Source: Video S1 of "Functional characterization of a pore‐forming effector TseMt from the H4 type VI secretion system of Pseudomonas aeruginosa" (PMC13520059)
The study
The authors study a fourth T6SS gene cluster, H4, in the clinical P. aeruginosa isolate LYSZa7. A T6SS is a contractile, phage-tail-like machine that bacteria use to deliver toxins into neighbouring cells. They test whether H4 works and what effectors it uses.

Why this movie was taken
It is part of the basic test of the H4 system. The strain is H4-Para, in which the H1-H3 systems are inactivated by deletions and the H4 promoters are replaced by an arabinose-inducible one and a constitutive one. Green is chromosomally encoded TssB4-sfGFP, a subunit of the H4 sheath. Cells for the matching still images were induced with 0.1% arabinose for 3 h; this is presumably the same. Live cells on an agarose pad, one panel, one image every 10 s for 10 min; a clock in seconds is printed. The field is 30 × 30 µm; the scale bar is unlabelled, probably 5 µm. The legend does not explain the white arrows.

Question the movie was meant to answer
How is TssB4-sfGFP distributed in these cells, and does that change over time?

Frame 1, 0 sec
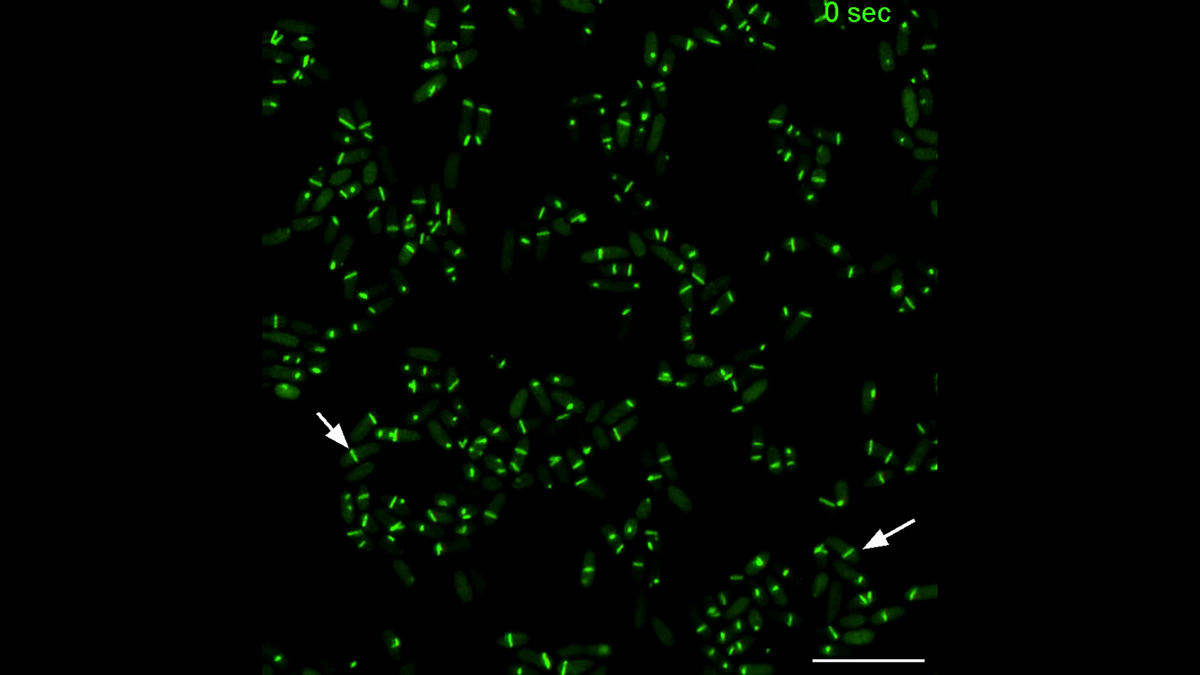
These *P. aeruginosa* cells are building H4 T6SS sheaths. In well-studied T6SSs, a membrane complex anchors a baseplate, from which an Hcp tube tipped by VgrG/PAAR grows inward as TssB and TssC polymerise around it into an extended sheath, often reaching the opposite side of the cell. Contraction to about half length, within milliseconds, drives the tube and its effectors outward; ClpV then dismantles the spent sheath and recycles its subunits. With H1-H3 inactivated and H4 driven by introduced promoters, the movie asks whether TssB4-sfGFP goes through this cycle. At one image per 10 s, contraction itself would appear only as a jump from long to short.

At time zero, TssB4 is already in several states. Many cells, including both arrowed ones, carry a straight bar running across most or all of their width, as expected of extended sheaths. Others hold one or more short rods or compact foci, which could be growing sheaths, contracted sheaths, sheaths seen end-on or aggregates; a single frame cannot separate these. Some cells show only diffuse signal, probably unassembled subunits, at levels that differ between cells. Assembly is therefore widespread but apparently unsynchronised, and firing remains to be shown.

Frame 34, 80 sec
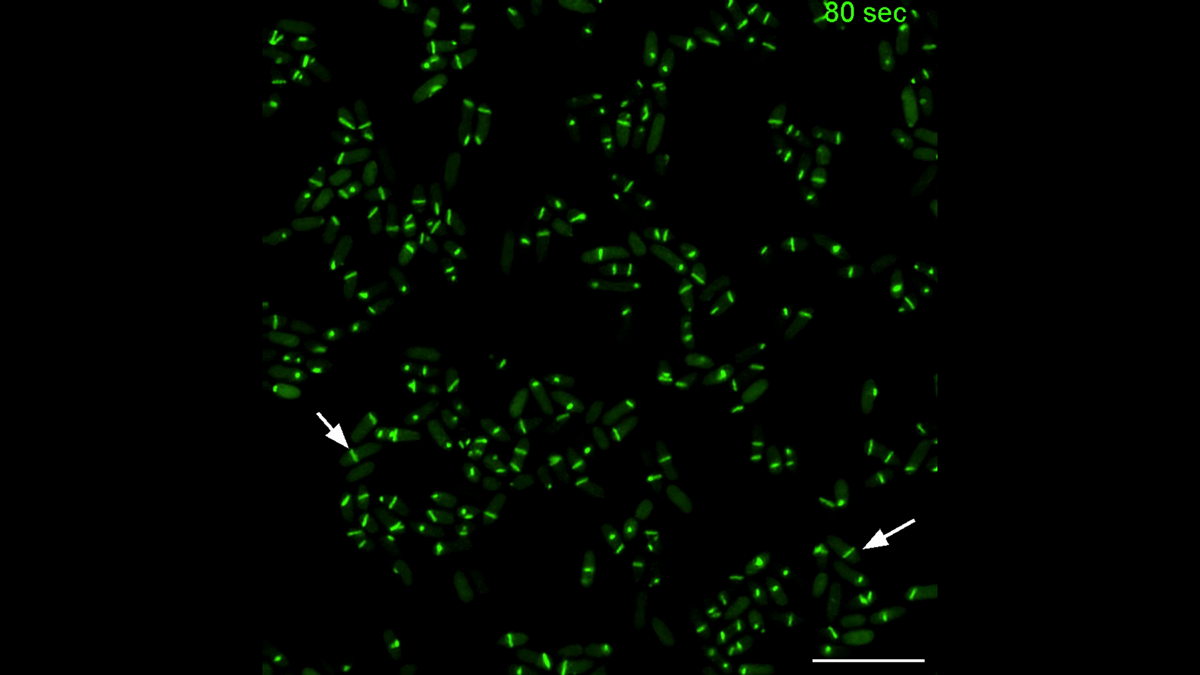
Over these 80 s, most H4 sheaths hold their state while a minority of cells redistribute TssB4. The cell-spanning bars in both arrowed cells keep their length and position, as do most others, so these sheaths neither fired nor were dismantled. In *Vibrio cholerae*, sheaths grow at about 38 nm/s (PMC5511345), so a bar of this length would take only tens of seconds to build; these may likewise be finished and waiting for a trigger, or stalled. Many short rods and foci also persist, which fits slow ClpV recycling or aggregation.

The active cells show that some TssB4 structures are mobile. In the group below the left arrow, a small focus beside a cross-cell bar disappears from one side of the bar and stands on the other within 30 s, while the bar stays put. A neighbour with several foci ends with a single oblique rod near one end, and a cell with a hazy patch gains a sharp polar focus. Contracted sheaths that have come loose, or aggregates, would drift like this, so a focus gained or lost is weak evidence of assembly or disassembly unless its whole path is seen. No long-to-short jump is resolved, so firing remains unshown.

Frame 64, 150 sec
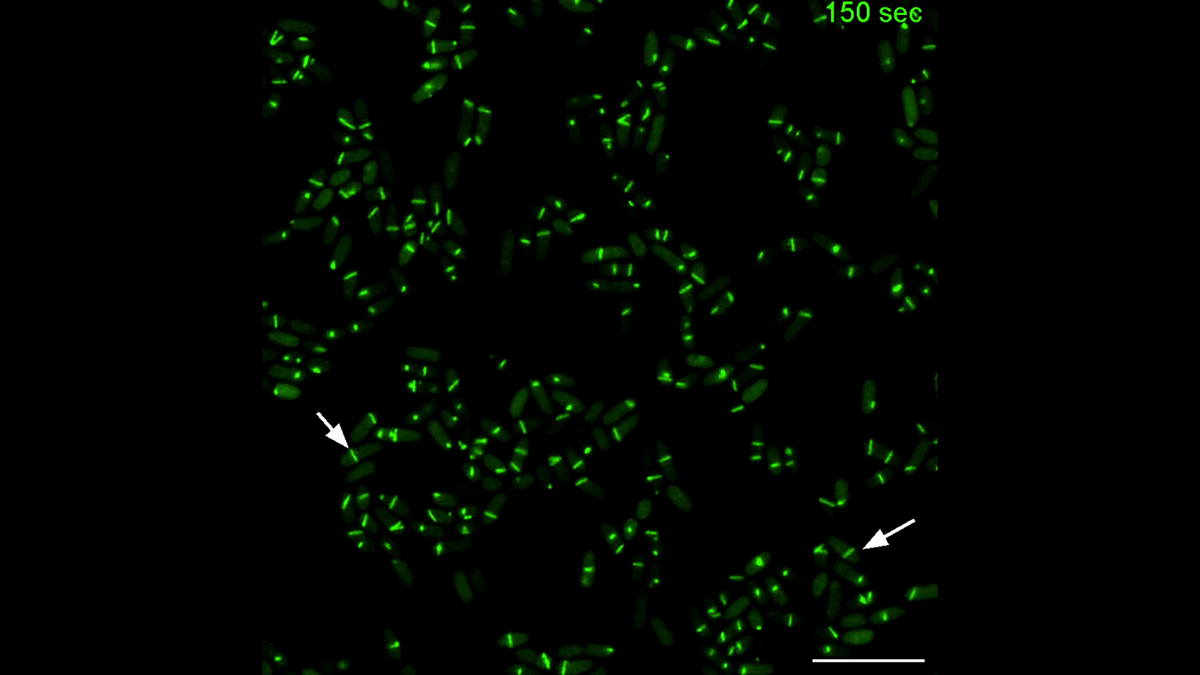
H4 builds a second sheath beside an existing one. In a bright cell of the upper central cluster, a small TssB4 spot next to the cross-cell bar is present by 80 s, elongates from about 110 s, and by 130 s is a full rod meeting the first in a V. A spot that grows steadily into a rod while its neighbour stays sharp is what polymerisation from a new baseplate should look like, and a change of focus would not explain it well. In a cell of the central chain, one structure likewise becomes two, although that pair could also have separated.

Other structures move rather than vanish. The bright cell at the lower edge of the left-hand group keeps its compact focus, which shifts along the cell edge towards the pole, so this is a mobile structure and not a disassembly. In the large cell near the top left, a compact rod becomes a hazy patch with small specks by 150 s, which could be loosening or movement away from the focal plane.

Both arrowed cells keep their cross-cell bars, as do most cells with sheaths. After 150 s these extended sheaths look long-lived, either held ready or stalled; firing is still not demonstrated.

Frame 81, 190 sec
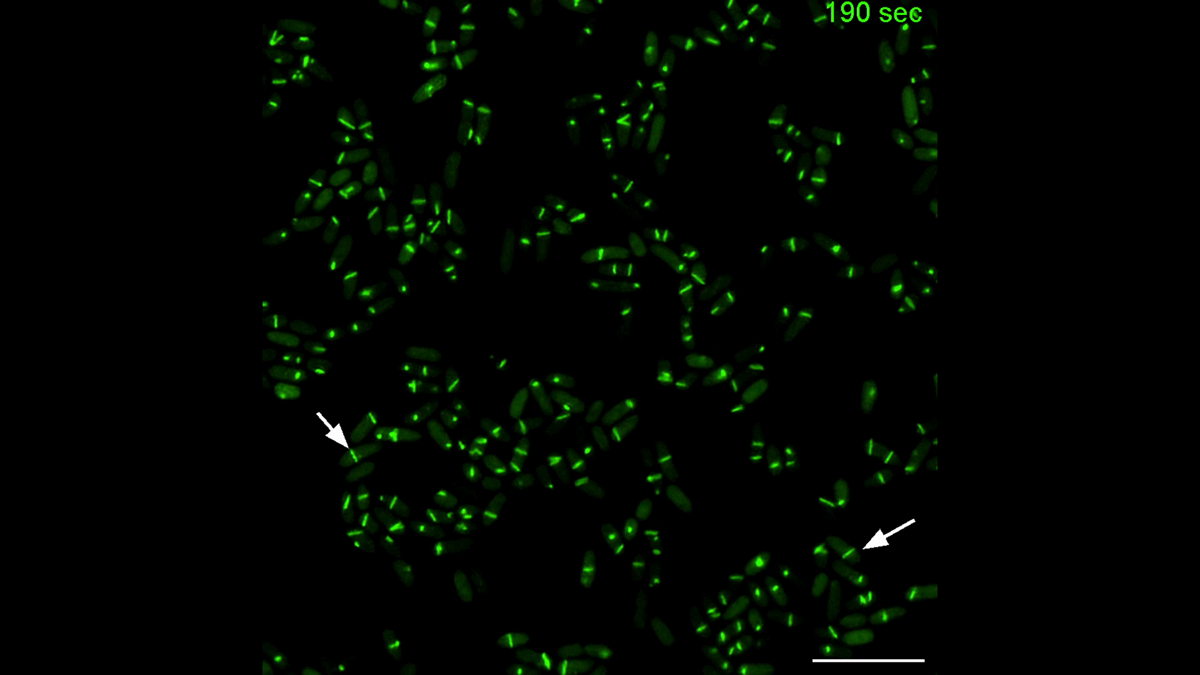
H4 structures can disappear singly while another in the same cytoplasm persists. A cell in the right-hand upper cluster keeps a compact focus to 170 s, has lost it by 180 s and does not regain it by 190 s, yet its cross-cell bar near the pole is unchanged. Disassembly therefore looks selective, as expected if ClpV strips contracted but not extended sheaths, though no ClpV is imaged and the focus could have drifted out of the focal plane.

Mobility explains other changes better than turnover. In the cell beside the left arrow, the bright polar structure shifts towards one edge and looks smaller at 190 s, but it is still there, and the bulky central structure stays. The bright cell at the lower edge of the left-hand group has its focus at a new position, and the large cell near the top left keeps its loosened patch, which changes outline from image to image.

The V of two rods in the upper central cluster holds, so the newly built sheath is waiting alongside the older one. Both arrowed bars persist, again suggesting held or stalled sheaths.

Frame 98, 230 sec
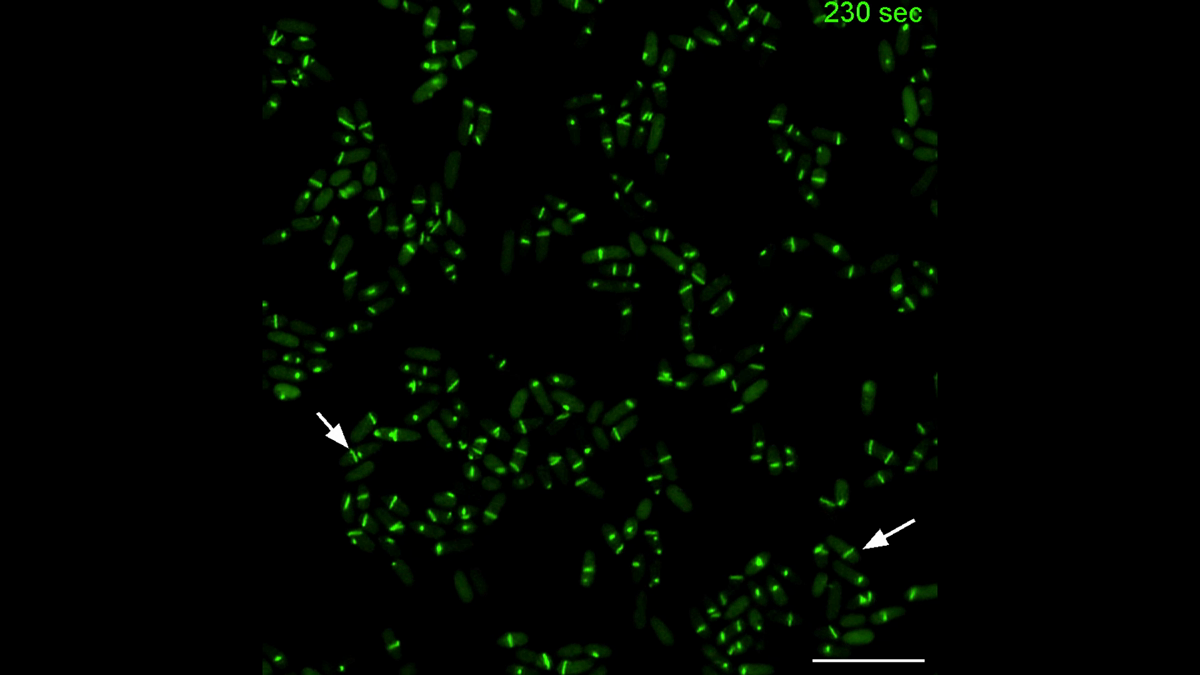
H4 now gives a clear candidate for firing. In a dim cell of the lower central group, a cross-cell TssB4 bar that has kept its length since the start becomes, between 210 and 220 s, a short bright body on one side of the cell, and it keeps that form to 230 s. Its apparent length falls from about 0.45 to 0.26 µm while its peak brightness rises by roughly 40%. Packing the same subunits into about half the length, towards one side, within one interval, is what sheath contraction predicts; a tilt or loss of focus should not also brighten it and keep it to one side.

H4 also starts new structures while older sheaths remain. In the left-arrowed cell a faint TssB4 spot appears beside the bar at 190-200 s and brightens to a compact focus by 220 s. In an elongated cell near the right edge of the field, previously diffuse apart from its pole, a faint mid-cell spot at 190 s lengthens into a short rod by 230 s. Both are probably growing sheaths drawing on the soluble pool, so neither a long-lived bar nor an old polar structure blocks another start.

The right-arrowed bar and most others persist, so turnover remains confined to a minority of sheaths.

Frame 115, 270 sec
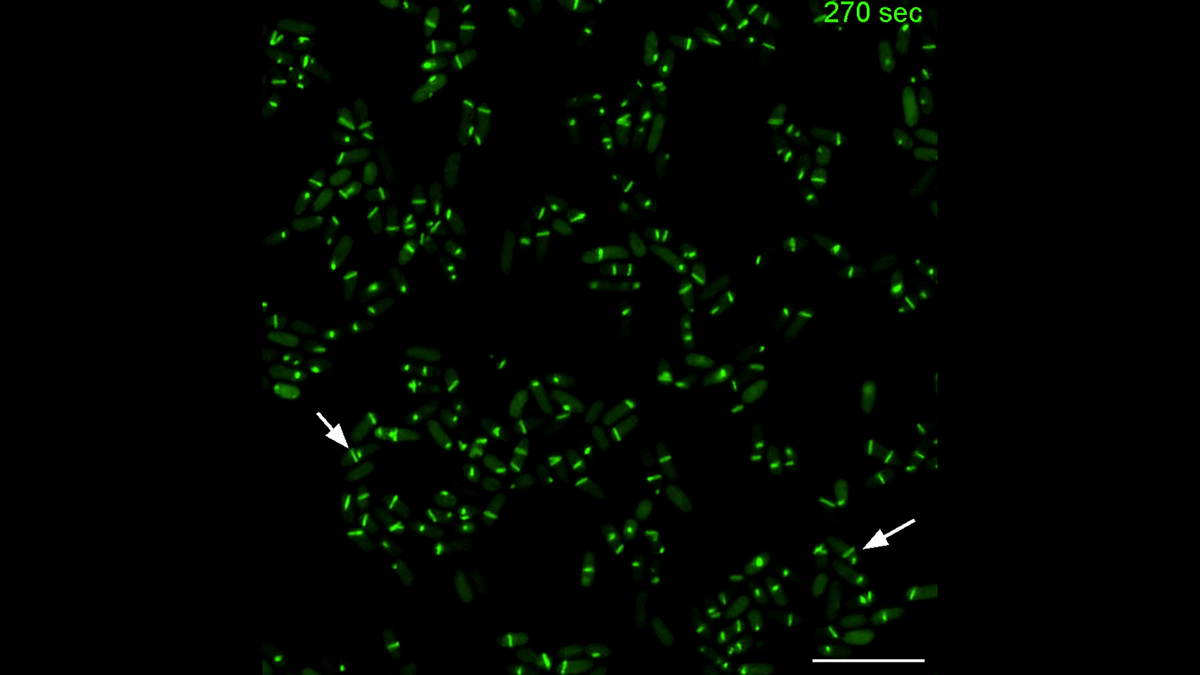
A second H4 sheath now makes a contraction-like jump. At the edge of the left-hand upper group, a bar that has held about 0.62 µm becomes, between 240 and 250 s, a thicker, brighter rod of about 0.40 µm at one end of its former length, and stays so to 270 s. The structure that shortened in the lower central group by 220 s also stays short and bright. Lasting shortening with brightening, in two unconnected cells, supports real sheath contraction.

Growth continues at the new sites. The mid-cell rod near the right edge of the field reaches a full cross-cell bar of about 0.5 µm by 260 s, roughly 70 s after its first faint spot. In the right-arrowed cell a faint spot appears at 240-250 s between the intact bar and the nearer pole and is clear by 260-270 s, so starting a second assembly is not peculiar to the left-arrowed cell, whose second structure also persists beside its unchanged bar.

In the cell beside the left arrow, the polar structure wanders within the pole, changing outline from image to image, as a detached contracted sheath or aggregate might. The V in the upper central cluster remains, apart from one blurred image at 270 s.

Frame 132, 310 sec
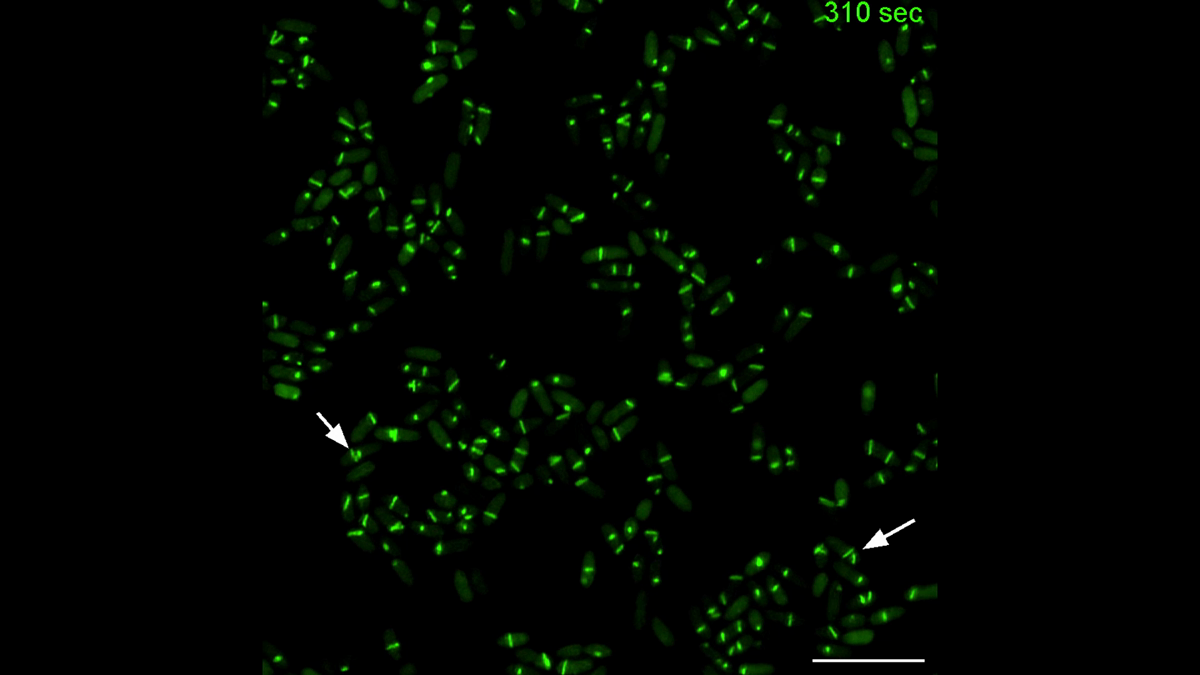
H4 keeps adding TssB4 to new sheaths while older ones wait. In the right-arrowed cell, the late spot lengthens steadily into a rod of about 0.4 µm by 300 s, angled against the intact bar; gradual lengthening over about 50 s, with the neighbouring bar still sharp, is what polymerisation predicts. In the left-arrowed cell the second structure has become a short, bright rod. The older bar beside it blurs in the 310 s image, but still spans most of the width, so this is not a convincing contraction. It has now been held extended for about 300 s.

In the cell beside the left arrow, the polar structure is not dismantled: from 280 s it moves along the cell to the central structure and by 310 s merges with it. Such travel means it is not anchored at the envelope, which fits a contracted sheath that has let go, or an aggregate.

The two shortened structures, in the lower central group and at the edge of the left-hand upper group, remain short and bright, so these H4 sheaths can stay compact for a minute or more after apparent contraction. Most extended sheaths still hold, including the recently built mid-cell bar near the right edge.

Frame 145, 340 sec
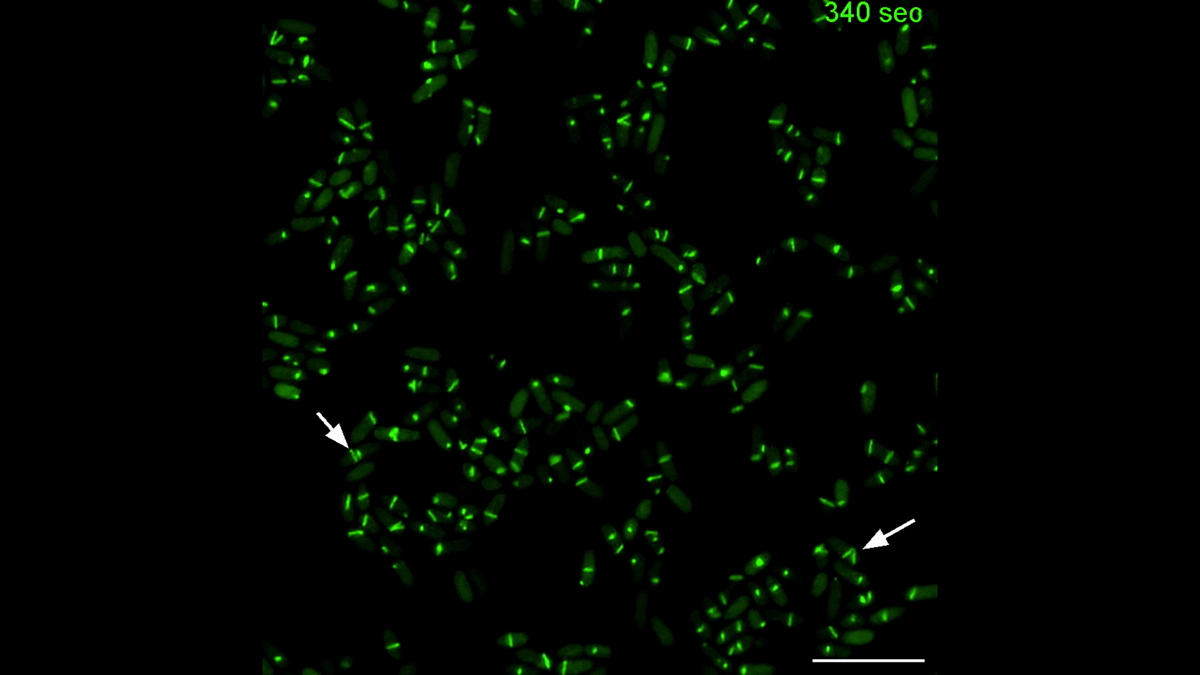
H4 now shows building and apparent firing of one sheath in a single cell. In the elongated cell near the right edge of the field, the mid-cell bar that grew from a faint spot between 190 and 260 s holds until 320 s, then by 330 s is a shorter, thicker body on one side of the cell, falling from about 0.50 to 0.33 µm, and it stays short at 340 s. It therefore waited extended for roughly a minute, far less than the bars that have stood since the start, so H4 sheaths differ widely in how long they hold.

Both arrowed cells run two sheaths side by side. In the left-arrowed cell the older bar is sharp and full length again at 320 s, beside a shorter, brighter partner, so its blurring at 310 s was not contraction. In the right-arrowed cell the second rod lengthens to about 0.5 µm beside the intact bar, supporting continued polymerisation at only a few nanometres per second.

A cell with a long-lived central bar, in the lower middle, sharpens a faint speck into a polar focus, either new assembly or a mobile structure coming into focus. Faint new spots also appear by 340 s in a cell of the left-hand upper group that already holds a bar near one pole.

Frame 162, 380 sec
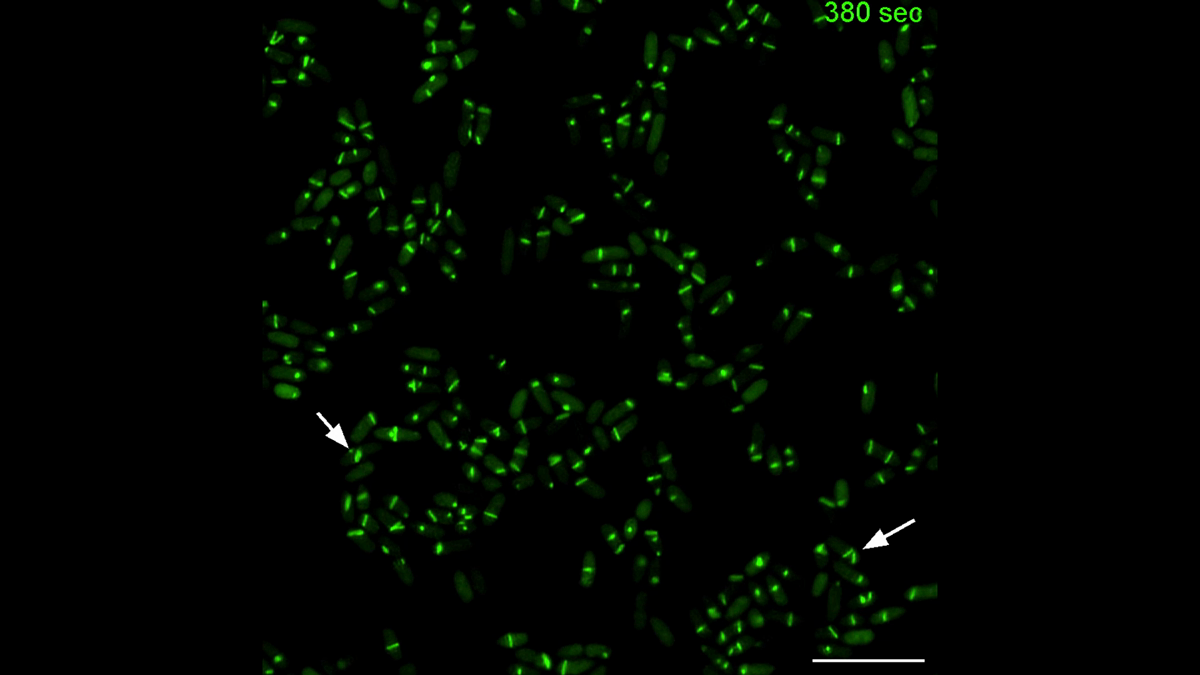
The left-arrowed H4 sheath now appears to fire after standing extended for at least 360 s. Between 360 and 370 s the old cross-cell bar is replaced by a short, thick rod towards the far side of the cell, with a small spot near its other former end, while the newer rod beside it is unchanged; by 380 s the short rod overlaps its neighbour. Since the partner stays sharp, tilt or defocus of the whole cell does not explain this. The leftover spot could be a piece of broken sheath: in enteroaggregative *E. coli*, some sheaths split and contract towards both sides (PMC6450956). Whether H4 does this is a guess.

Recycling probably follows contraction elsewhere. In the lower central group, the body that shortened by 220 s stays compact to 340 s, then becomes a haze by 370-380 s, as expected when ClpV releases subunits, though movement out of focus is possible.

Assembly also continues. In the large cell near the top left, a spot opposite an older focus lengthens to about 0.3 µm by 380 s, and a cell of the left-hand upper group grows a short second rod. The lower-middle cell loses its polar focus but keeps its central bar. The right-arrowed pair and most extended sheaths persist.

